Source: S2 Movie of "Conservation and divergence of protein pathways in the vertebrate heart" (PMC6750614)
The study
The authors compare heart proteins of pig, mouse and two frogs, then use TALENs to mutate one gene, kcp (a secreted, cysteine-rich protein), in Xenopus laevis and examine the hearts of the froglets.

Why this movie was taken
It is captioned as the wild-type control for the ultrasound of kcp mutants. A living, tricaine-sedated Stage 64 froglet is imaged through the chest. Greyscale is tissue echo; red is blood flow detected by power Doppler, aimed at the ventricle; the yellow box is presumably the Doppler region. One panel; depth ruler in mm at right (1 to 8). The frame counter runs 1/100 to 100/100; no frame interval is given. Traces and a BPM readout lie below; the paper does not discuss them. Unsure: the on-screen label is "KCP-F1.1", so genotype rests on the caption; the caption says dorsal is up, but the methods say froglets lay dorsal side down; the screen says 40 MHz, the methods 30 MHz.

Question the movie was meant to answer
Where is blood flow detected in the control froglet's heart, how much, and how does it vary over time?

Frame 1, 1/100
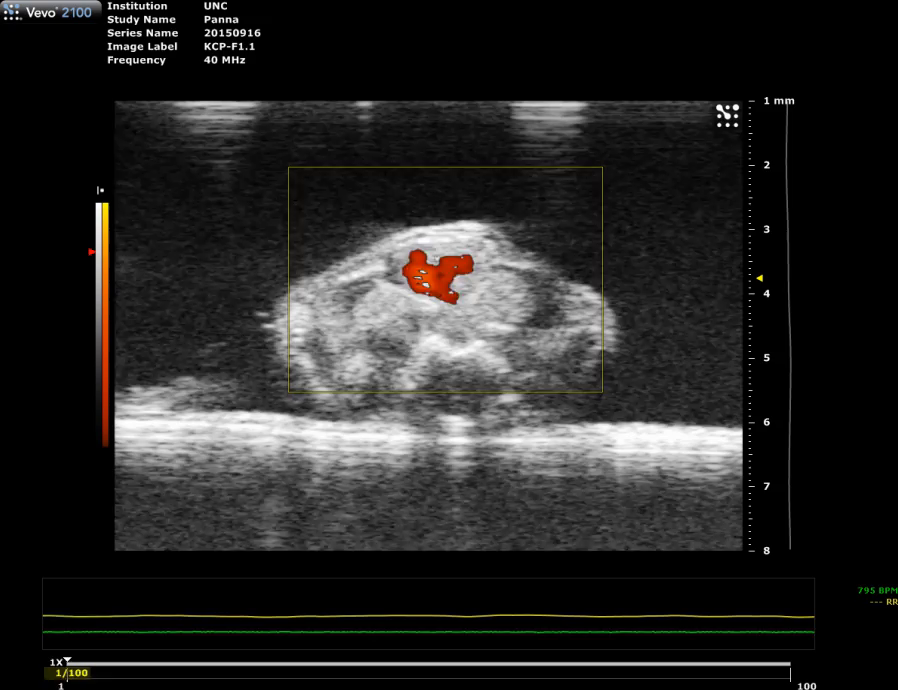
The froglet's heart is pumping, or at least moving blood, just beneath the chest wall. A Xenopus heart has two atria that fill a single, spongy ventricle, which ejects through the conus arteriosus. From other work, muscular ridges within the ventricle and the spiral fold of the conus limit mixing of oxygen-rich and oxygen-poor blood. Each beat should therefore alternate filling and ejection, and nucleated red cells scatter the ultrasound as they move. Power Doppler reports the strength of that moving-blood signal, but not its direction, so inflow and outflow look alike. This animal, captioned wild-type, sets the baseline for asking whether loss of the secreted protein Kcp disturbs flow.

Blood is moving now in one connected, lobed region about 1.1 mm wide, 3.3 to 4.2 mm deep, with the strongest signal toward one side and small gaps within it. The gaps could be trabecular muscle or blood too slow to detect. The lobes may include the ventricle and a neighbouring chamber or outflow, but no walls or valves are clear enough to say. The heart's shallow position, with probable vertebral echoes deeper, suggests the belly faces the probe. One frame cannot give the cardiac phase, and the flat trace makes 795 BPM implausible as a heart rate.

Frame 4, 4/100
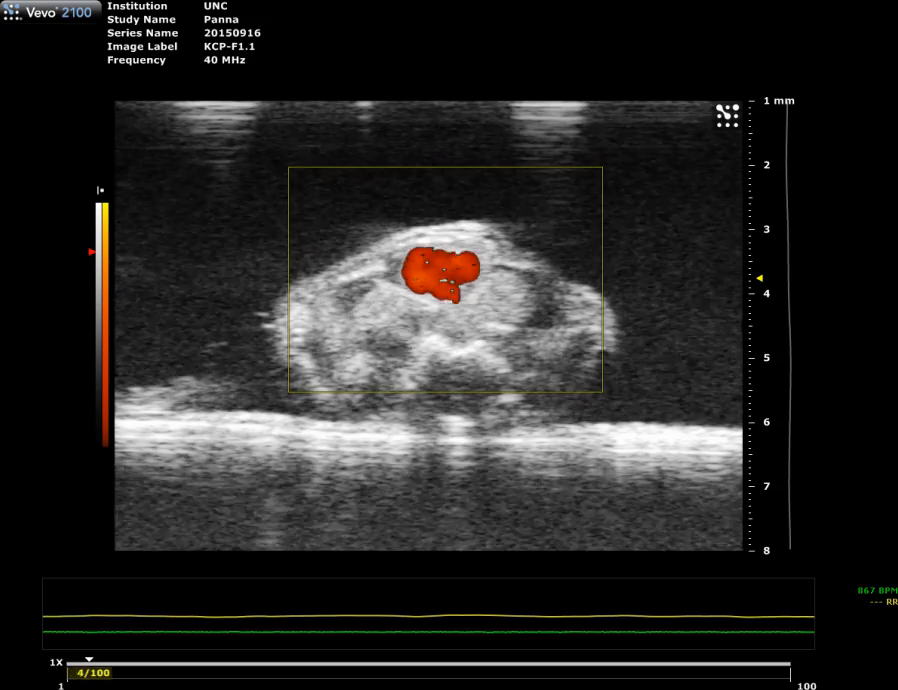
The heart is now in a phase where more of its blood is moving fast enough to detect. The flow region grows steadily rather than flickering: the notch on its chest-wall side fills in first, then the bay between the deeper lobes narrows, until a nearly solid mass about 1.2 mm across remains. Its deep tip and one flank hardly shift and the surrounding tissue stays still, so this is a change within the heart, not body movement. Flow spreads without becoming much stronger at its peak, as if blood were entering or speeding up in neighbouring spaces. Ventricular filling is a reasonable guess, but early ejection, or moving heart wall adding to the Doppler signal, could look similar.

The earlier gaps closed and different small ones opened, so they were probably pockets of slow or weak-signal blood rather than fixed trabeculae. The BPM readout jumps to 867 over a still-flat trace, again arguing against using it as a heart rate.

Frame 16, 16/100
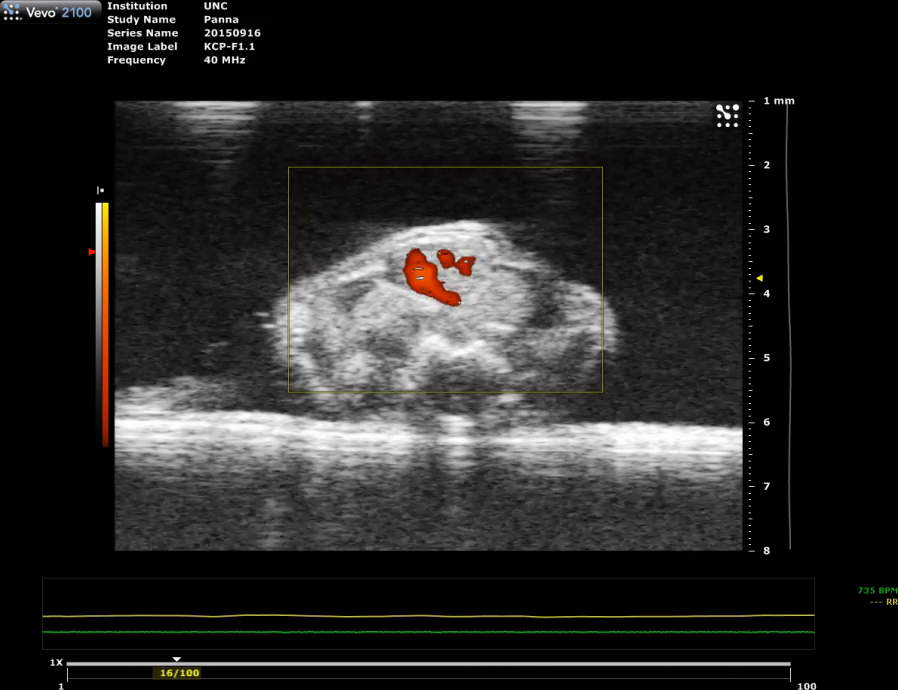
The heart has passed from a phase of widespread flow into one where much of its blood is too slow to detect. Flow stays broad for most of the interval and is widest near frame 11. A slit opens between the centre and the far lobe at frames 7 to 8 and closes again, while smaller gaps come and go. Flow then collapses within about three frames: a curved gap opens through the middle and widens until nearly 40% of the flow area is gone. What persists is a crescent along one flank to the deep tip, plus two small linked patches near the chest wall. The surrounding tissue holds still, so the heart has not simply left the imaging plane.

The crescent's peak signal remains about as strong, so blood is still moving there while the centre falls silent. Probably the crescent is a separate stream, such as an inflow or outflow path, or a neighbouring chamber, while blood in the centre slows as filling or ejection ends. Blood turning across the beam could also drop out. No wall is seen closing in, so this loss of flow signal does not by itself show contraction.

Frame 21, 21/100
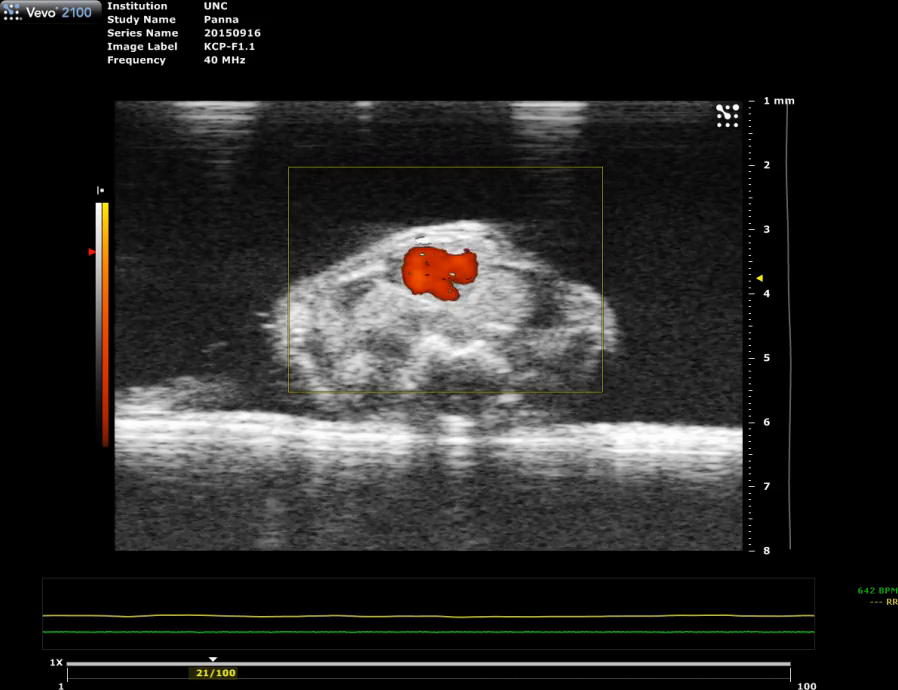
The heart's blood is moving again across most of the flow region, so the central silence was a passing phase rather than solid muscle or lost contact. At first the crescent only frays, then flow bridges from it to the patches near the chest wall, and the space between fills within a few frames. A nearly solid mass about 1.2 mm wide results, with one notch between its deeper lobes.

The chest wall and vertebral echoes hold still, and the strongest signal stays on the crescent's side. Flow therefore returns by spreading, not by a marked rise in peak signal. That fits blood entering the spongy ventricle from a persistent stream, though ejection remains possible because direction is hidden. The deep tip draws back slightly, perhaps as that stream slows or shifts.

Rise, collapse and rise again suggest a heartbeat rhythm, with roughly 15 to 20 frames per beat as a first guess. The BPM readout instead drifts to 642 over flat traces.

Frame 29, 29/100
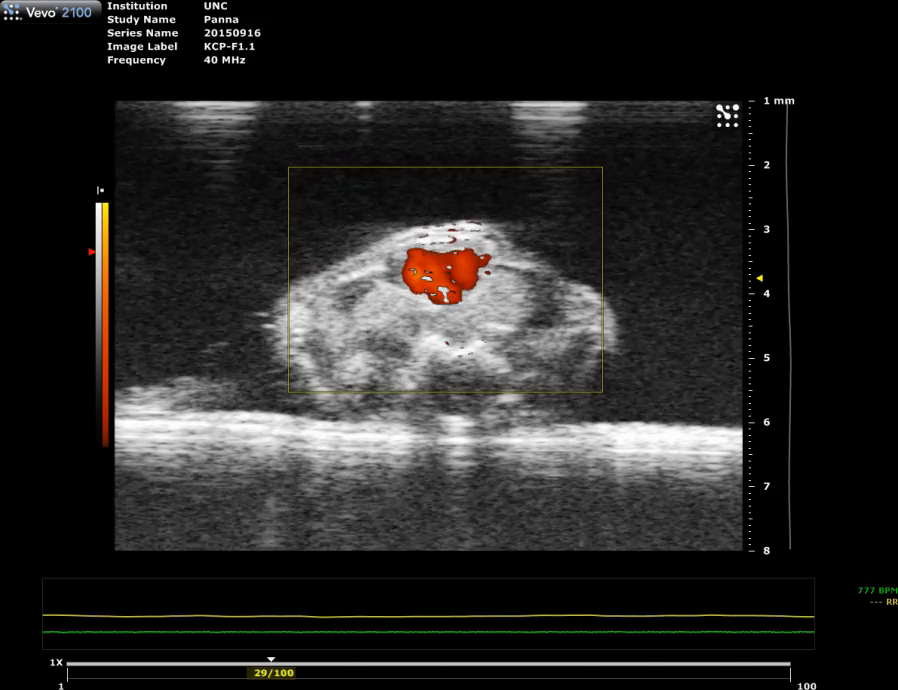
The heart stays in its broad-flow phase, with blood moving through most of the region rather than falling silent again. The bay between the deeper lobes largely fills and the deep tip broadens. Between about frames 24 and 28, however, a narrow slit of weak signal stands between the centre and the far lobe, much like the one at frames 7 to 8. Blood there is probably slow or turning near the detection limit, so a brief slowing may recur after each spread of flow. The strongest signal stays on the former crescent's side and rises only slightly, so the spread fits continued filling, though ejection is not excluded.

Late in the interval, a short spur of signal appears on the opposite flank. It could be blood entering a neighbouring chamber or vessel, but sparse Doppler signal now also lines the bright chest-wall and vertebral echoes, where no such flow is expected. That suggests a slight body movement, perhaps a breath or the heartbeat's recoil, so the spur and the new gap at the deep tip are uncertain. With no second collapse yet, the guess of 15 to 20 frames per beat remains untested.

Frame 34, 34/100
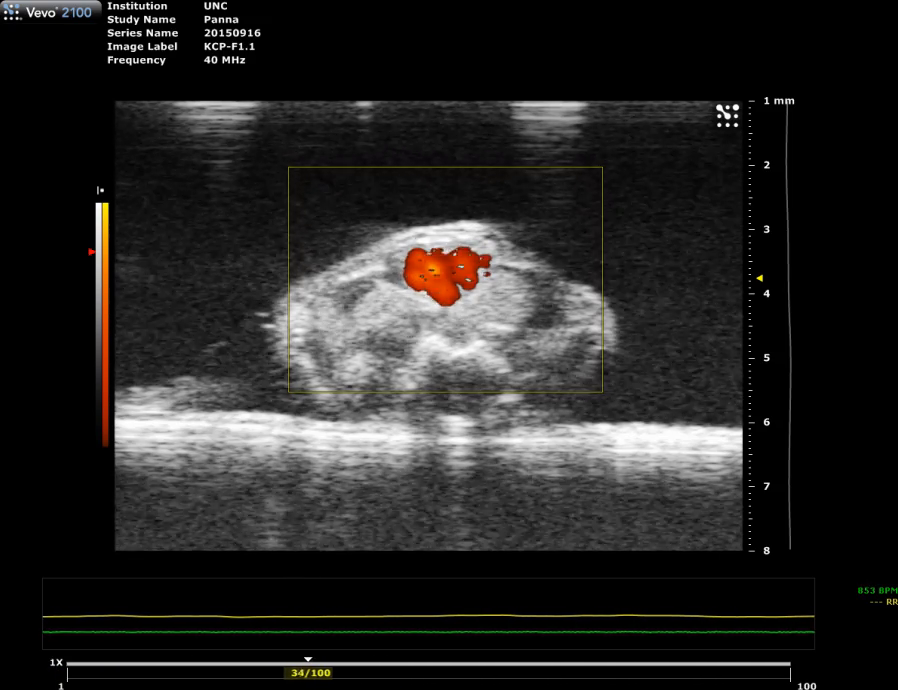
The heart's blood is now gathering into a stronger stream, at about the time a 15 to 20 frame beat would have predicted a second silence. Flow along the former crescent's side joins the deep tip in a continuous solid band, closing the tip's gap, and its peak signal rises and shifts toward the centre. More red cells are probably moving along this path, although power Doppler is also sensitive to moving tissue (PMC9741924), so some of the rise could be motion. Meanwhile the bay between the deeper lobes reopens, the chest-wall margin becomes notched, and the opposite lobe breaks up with small gaps. This could be late filling, or blood converging toward an outlet as ejection begins; without direction or visible valves, I cannot choose.

The sparse signal on chest wall and vertebrae is strongest at frames 30 to 31 and then almost vanishes, as expected of a passing body movement. The side spur outlasts it, and a similar extension appeared briefly at frames 5 to 7 without wall signal, so it is more likely real blood in an adjoining chamber or vessel. Flow stays broad where a silence was expected: either the beat is longer than guessed, or one quiet phase was weak or masked.

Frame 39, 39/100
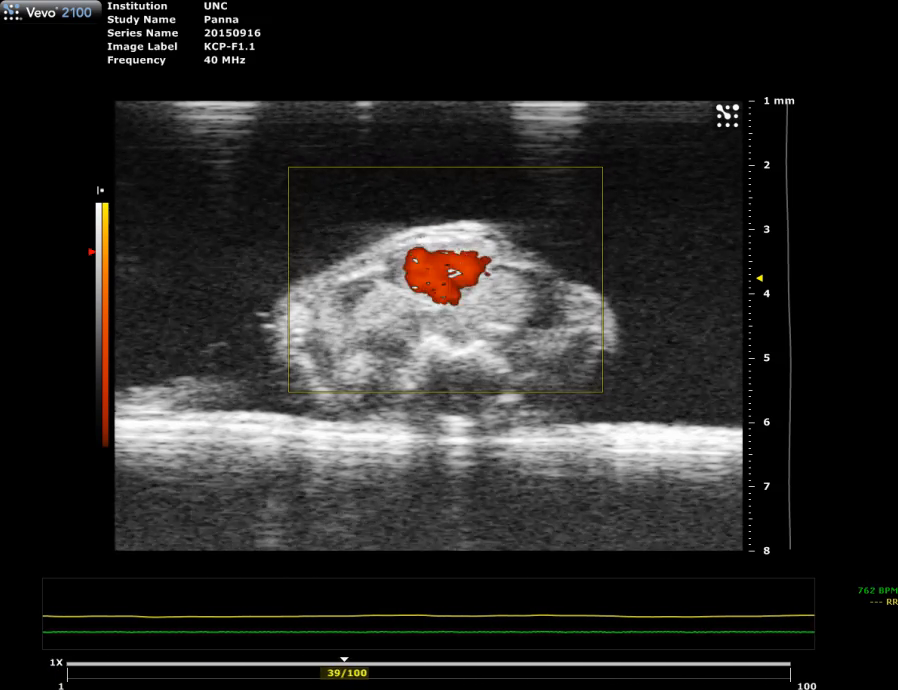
The heart's blood is losing its concentrated stream while staying in motion across nearly the same area. The strong central signal fades over two to three frames, leaving weaker, more even flow, so the stronger stream was brief. Probably a short surge of inflow or ejection has passed and the blood is slowing or dispersing through the ventricle's spongy spaces.

The chest-wall margin smooths and the bay between the deeper lobes partly fills, while the deep tip turns ragged. The side spur stays joined to the opposite lobe, which supports real blood there. Late on, a V-shaped gap opens between the centre and that lobe. It could begin another central silence, but it lies where the slits of frames 7 to 8 and 24 to 28 opened and closed without one.

More than 20 frames have now passed since the first collapse without a second. Either the beat is longer than 15 to 20 frames, or one silence, expected just when signal crossed the still chest wall and spine, was weak, masked by movement or missed by sampling.

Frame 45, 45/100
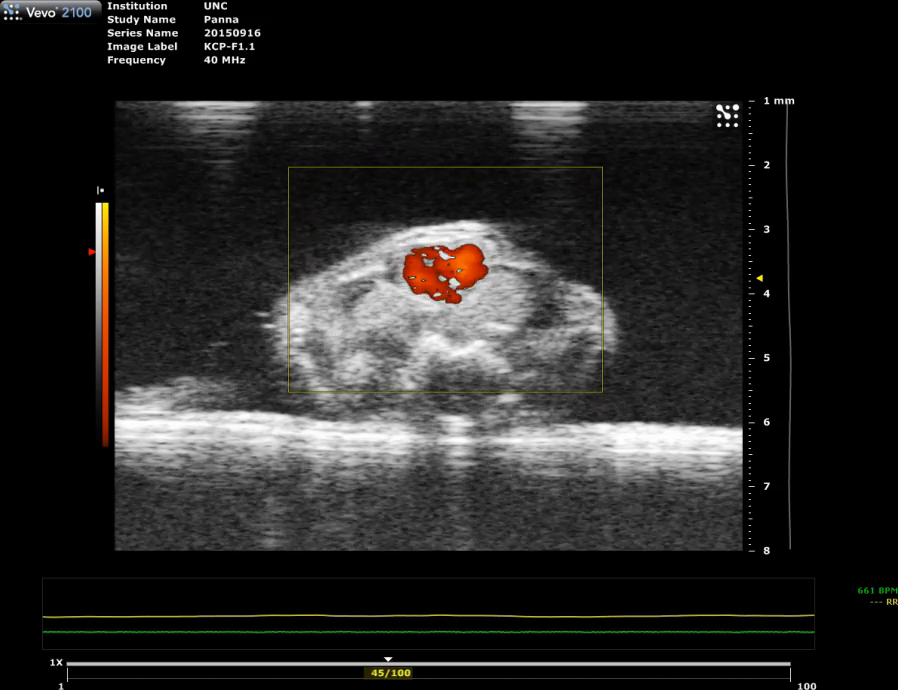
The heart's strongest blood flow has moved to the lobe opposite the former crescent. That lobe rounds up over two or three frames, bulges toward the chest wall, and then gains signal steadily to a clear peak, while flow on the crescent's side stays weaker. Chest wall and vertebrae hold still, so more blood is probably moving through this lobe.

Having surged at different times, the two sides may be separate compartments or streams, such as ventricle and conus, or ventricle and atrium. Blood passing from one to the other would fit, but without direction I cannot tell ejection from filling. The side spur merges into the swelling lobe, so it was perhaps its edge rather than a distinct vessel.

The V-shaped gap did not grow into a central silence; instead the bay between the deeper lobes deepened. At the end, gaps break up flow in the centre and crescent side, possibly the start of a second collapse.

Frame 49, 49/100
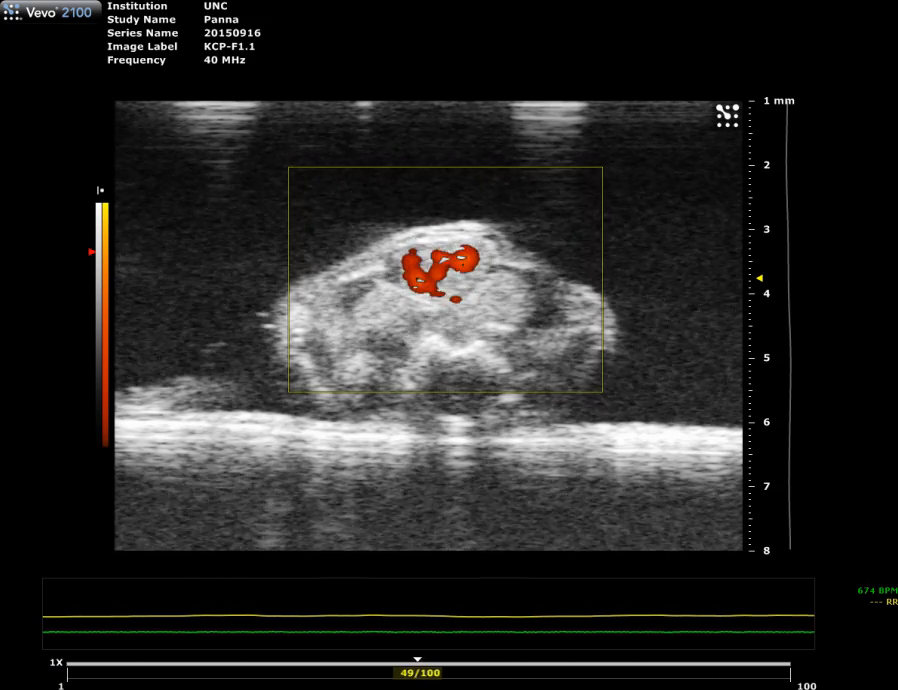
The heart's blood drops below detection across much of the flow region for a second time, so the central silence does recur. A gap opens within one frame between the crescent and the opposite lobe. The deep tip then pinches off to a small spot, while the lobe shrinks and loses its peak signal more gradually, until about 44% of the preceding flow area is gone. The crescent persists along the same flank as before, joined to the lobe by a narrow diagonal band.

That return to the same place suggests a real path or chamber with longer-lasting flow, rather than random dropout. The lobe's surge just before this collapse would fit a pulse of ejection passing and fading, with the lobe perhaps part of the outflow, but the end of an atrial or filling pulse would look similar.

The two collapses begin about 32 frames apart. That could be one long beat, or two beats of about 16 frames with the silence between them hidden near frame 30, when the chest wall showed motion signal; one interval cannot decide, and aliasing remains possible.

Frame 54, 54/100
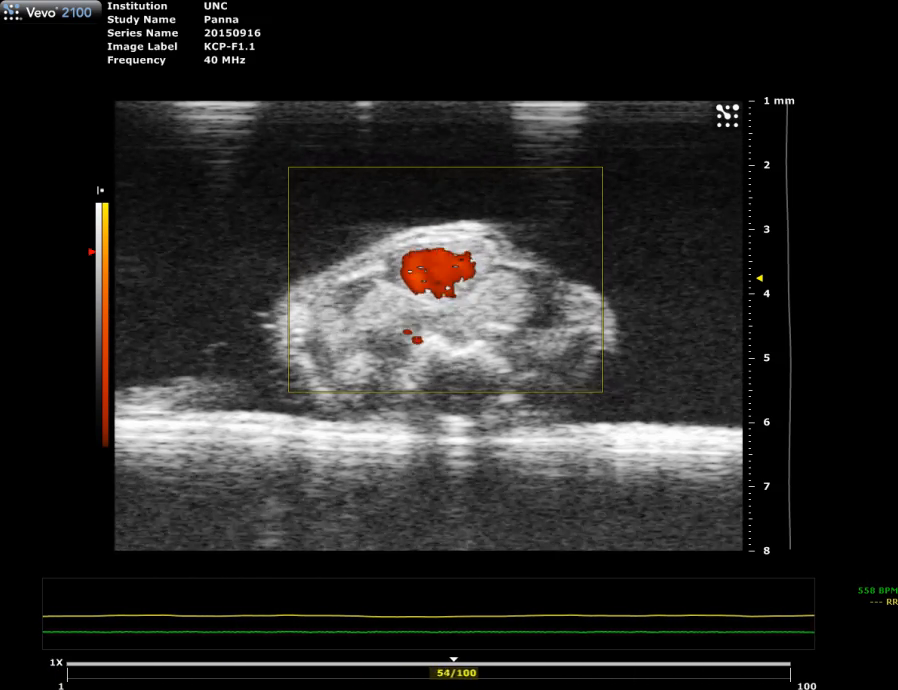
The heart's blood is moving again across nearly the whole flow region, so the second silence ends like the first. The crescent thickens inward and joins the patch near the chest wall, then the centre fills within about two frames, leaving a nearly solid mass about 1.2 mm wide. The opposite lobe has lost its surge and become ragged, and signal is now almost even across the region rather than concentrated on one side. A surge in the lobe, a brief silence and a refill beginning at the crescent would fit ejection followed by ventricular filling, though direction remains hidden.

The two refills are about 34 frames apart, close to the spacing of the collapses, which strengthens the case for a repeating beat. The repeat could still be one long cycle or two of about 17 frames.

Two small spots also appear just in front of the vertebral echoes and enlarge. Frogs carry their dorsal aorta and large veins in this area, so these may be vessels receiving a pulse. The chest wall stays free of signal, arguing against broad body movement, but local tissue motion remains possible.

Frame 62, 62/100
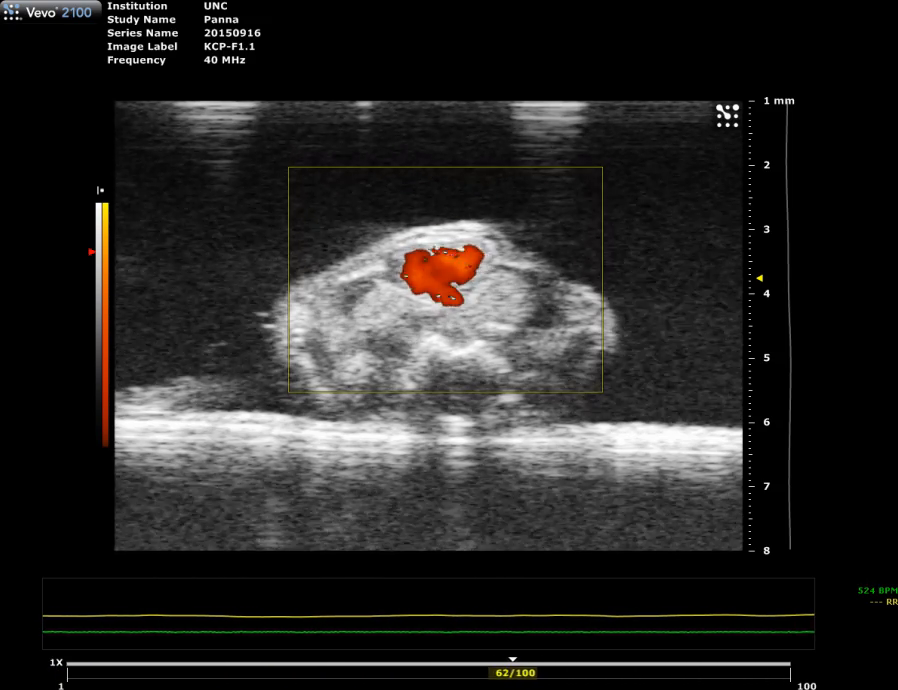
The heart holds its broad-flow phase for several frames, then gathers its blood into a stronger stream toward the lobe opposite the crescent. That lobe widens early, reaching out on its flank at frames 56 to 59 where the earlier spur lay, while gaps multiply across the middle, as if blood were slowing or turning in the spongy ventricle. The gaps then largely close, and signal rises through the centre into the lobe. Meanwhile the bay beside the deep tip reopens, leaving the tip a narrow projection, and the chest-wall margin becomes notched.

More blood is probably being driven along this path, perhaps as early ejection, though late filling or an atrial pulse could look alike.

The lobe's last surge came about 17 frames earlier, roughly half the spacing between collapses. Either surges occur more than once per cycle, or each beat takes about 17 frames and one silence near frame 30 was hidden; a collapse soon would favour the shorter beat.

The two spots before the vertebrae vanished within a frame, so the case for pulsing vessels is weaker.

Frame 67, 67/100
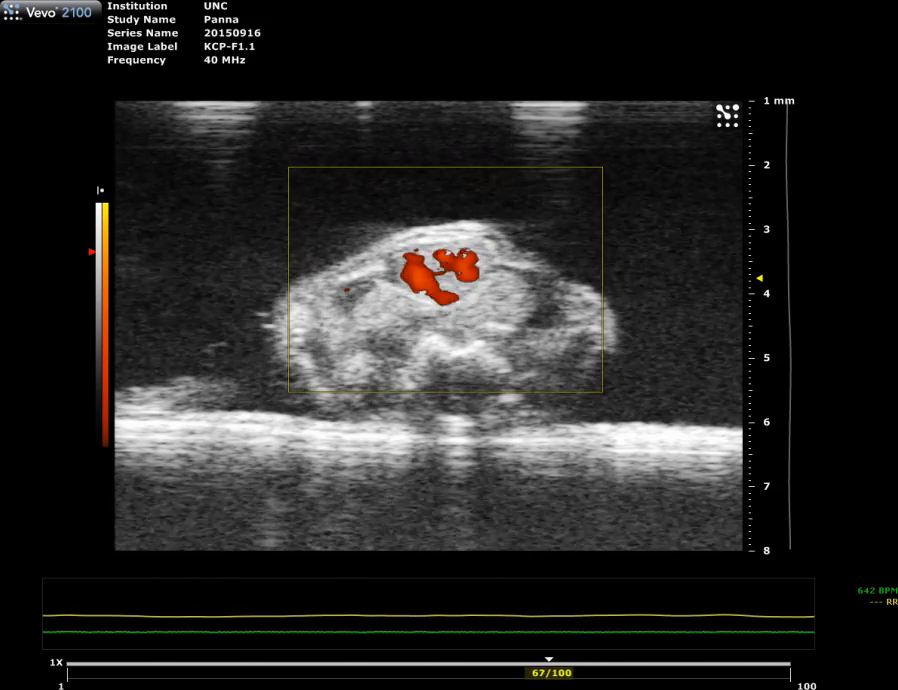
The heart's blood falls silent through the centre for a third time, again straight after a surge in the lobe opposite the crescent. A diagonal gap opens in one frame and by the next separates lobe and crescent. The lobe then shrinks over several frames into ragged patches and loses its peak, leaving a thin strand to the crescent. The crescent keeps its signal and, this time, its continuous path to the deep tip.

The repeated order, with the lobe surging, the centre dropping out and the lobe fading more slowly, suggests two linked compartments or streams. A pulse of ejection passing into an outflow would fit, but a filling pulse ending would too. The gap's similar position may mark a wall that spreading Doppler signal covers when flow is strong.

This collapse begins only about 17 to 18 frames after the second, so a beat near 17 frames now fits better than one near 33. That requires an expected silence around frame 30 to have been weak, masked by movement or missed by sampling.

